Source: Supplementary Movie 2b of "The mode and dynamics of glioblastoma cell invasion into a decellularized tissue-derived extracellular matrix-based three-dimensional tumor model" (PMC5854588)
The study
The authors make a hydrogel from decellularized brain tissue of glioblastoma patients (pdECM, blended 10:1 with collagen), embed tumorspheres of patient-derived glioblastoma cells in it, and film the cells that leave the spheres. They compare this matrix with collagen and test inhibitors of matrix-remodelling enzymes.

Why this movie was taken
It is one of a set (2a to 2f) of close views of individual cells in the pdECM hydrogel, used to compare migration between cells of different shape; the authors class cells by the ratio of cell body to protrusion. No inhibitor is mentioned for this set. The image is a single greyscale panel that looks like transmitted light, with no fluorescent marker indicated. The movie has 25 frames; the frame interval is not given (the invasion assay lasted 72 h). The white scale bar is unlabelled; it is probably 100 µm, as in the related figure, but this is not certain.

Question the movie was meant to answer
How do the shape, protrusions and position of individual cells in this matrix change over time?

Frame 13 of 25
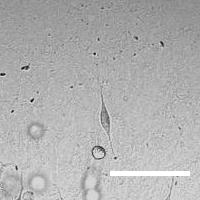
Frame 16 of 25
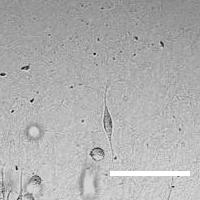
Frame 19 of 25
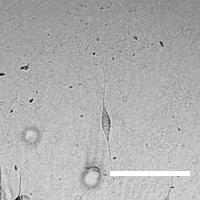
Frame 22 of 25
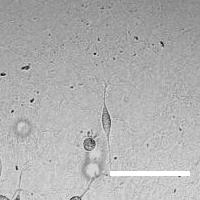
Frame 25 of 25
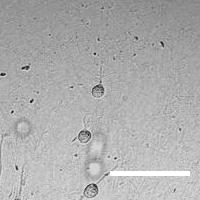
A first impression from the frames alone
Two cells whose processes converge on one spot jump in the same interval, and one then reaches along the other's vacated track. Seen: in frames 21-23 the faint rear process of the spindle cell runs down to about the place where the lower cell's forked process ends. Between frames 23 and 24 the spindle loses its rear process and its body jumps about 34 µm (if the bar is 100 µm). In the same interval the lower body jumps roughly 25 µm toward the shared spot. The sharply focused round cell and the blurred cells barely move in that interval, so a longer gap between frames does not explain it easily. By frame 25 the lower cell's process reaches further, toward the speck where the spindle's tail used to end. Inference: the cells may have been coupled, tip to tip or through the same patch of gel, so that one release changed tension on both; the newcomer may then reuse the opened track. The notes describe the two jumps but not the convergence. Coincidence and overlap at different depths remain possible, and the bar hides part of the area.

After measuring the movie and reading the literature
Two neighbouring tumour cells lurch in one interval
In one pair of brain-tumour cells whose thin arms end close together, both cells lurch between the same two frames, but such lurches coincide about as often as chance predicts in the cells counted and the second cell crosses the first one's path instead of following it, so no link between them is shown.

The decisive test of coupling could not be made. If one cell's release pulled on the other, the gel where their tips meet should move; the only marker there, a speck under the lower cell's process and beside the scale bar, failed a check with known shifts. What follows concerns one pair of cells and one event.

A spindle-shaped glioblastoma cell sits almost still between a front and a rear process. A second cell enters from below and sends a process towards the spindle's rear tip. Between frames 23 and 24 the spindle moves 36.7 µm (bar taken as 100 µm), against 0.4-9.9 µm otherwise, and the lower cell about 24 µm after two nearly still intervals. The focused round cell moves 3.5 µm, and registration and frame difference are ordinary. In projection the tips come within about 8 µm, and a hooked line in frame 21 ends about at the tail. So the jumps and the closeness are seen. Contact, depth and cause are not.

Is the timing special? Across 9 cells in 4 close-up movies, 19 of 101 cell-intervals contain a step of at least 15 µm. Over 8 pairs, 3 joint jumps were observed and 2.77 expected if cells act independently. In this pair, 1 was seen against 0.20 expected, but over 5 shared intervals and chosen after the fact. In movie 2a a leader and a follower pressed against it step together once, while three other leader steps of that size have no follower step to match.

The gel evidence is limited and mixed. A speck about 23 µm from the shared speck moved less than 0.1 px, where a 0.25 px shift would register. Against my reading, gel ahead of the spindle's front tip moved 0.18 px, second largest of 24 intervals, though the cell's own process enters that block; the noisy strip below the bar ranked sixth.

Track reuse is contradicted in this case: the tail ran at 81-83° and the newcomer's process at -40°, nearly its earlier heading, so they cross at about 58°.

The paper describes saltatory relocation for this movie, apparently shows the same spindle in Fig 5A, and proposes invasion tracks. It reports no paired jumps (text read in full). Slingshot migration and tension-triggered soma movement are known single-cell causes. I hold two independent saltatory jumps at about 80%. Coupling stays at about one in ten, and needs finer time sampling, z-stacks, gel markers at the tips and many pairs.

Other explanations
1. Coupling by tip contact or a shared gel patch (about 12%). For: 1 joint jump against 0.20 expected in this pair; tips about 8 µm apart in projection; hooked line meeting the tail in frame 21. Against: no excess over the 8 pairs pooled (3 against 2.77); no shift of a speck 23 µm away. The decisive test at the shared patch failed its sensitivity check.

2. Reuse of the vacated track (about 5%; independent of the cause of the jumps). For: the process enters the region the tail had just left. Against: it crosses the tail line at about 58° and keeps its earlier heading. n = 1.

3. Longer time gap or stage shift (about 3%). For: no time stamps; two of three focused cells tracked jump together. Against: third cell 3.5 µm, registration 0.00, -0.05 px, ordinary frame difference.

4. Contact or crowding, as in 2a frames 10-11 (below 5%). For: seen once there between touching bodies. Against: bodies here are about 90 px apart.

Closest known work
Nearest opened: PMC5854588 (source): same saltatory jump, apparently the same spindle in Fig 5A, plus presumed invasion tracks. What is left is one joint jump of two cells, not shown to be more than chance.

PMC6414652 (opened by passages): 'slingshot' migration, where trailing adhesion failure gives matrix recoil and a sudden forward jump with large bead displacements at the former rear. Same: a long pause, then sudden relocation. Differs: synthetic fibres, recoil measured, no second cell triggered in the passages read.

PMC11790904 (opened by passages): in neurons, leading-process extension raises membrane tension and triggers soma translocation. A single-cell cause that would fit the lower cell; different cell type.

PMC6503361 (opened by passages): glioma stem cells in brain slices; passages returned do not address paired jumps.

PMC6478854 (search abstract only): contracting fibroblasts attract macrophages through collagen deformation; different cell types and scale.

PMC9110550, PMC10980809 (search abstracts only): invasion along channels or microtracks.

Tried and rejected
Sub-pixel tracking of the shared speck (105,174): failed its injection test, not used. My first reading, 'no gel shift at the shared place', was therefore narrowed to a speck about 23 µm away. The first chance estimate of 0.19 was replaced by the pooled count, which mixes fitted and eye-read positions and is dominated by movies 2a and 2d. The lower-tail filter was unusable because the bar edge gave -11 to -13 with no tail. Segmentation missed edge cells, so circle fits were used. Movies 1a and 1d were not used for shuffled tracks: processes unresolved, and 1a is stamped at 15 min per frame. Three searches on followers and tracks and one on matrix coupling found no paired-jump report; one on rear release and recoil gave the slingshot paper.

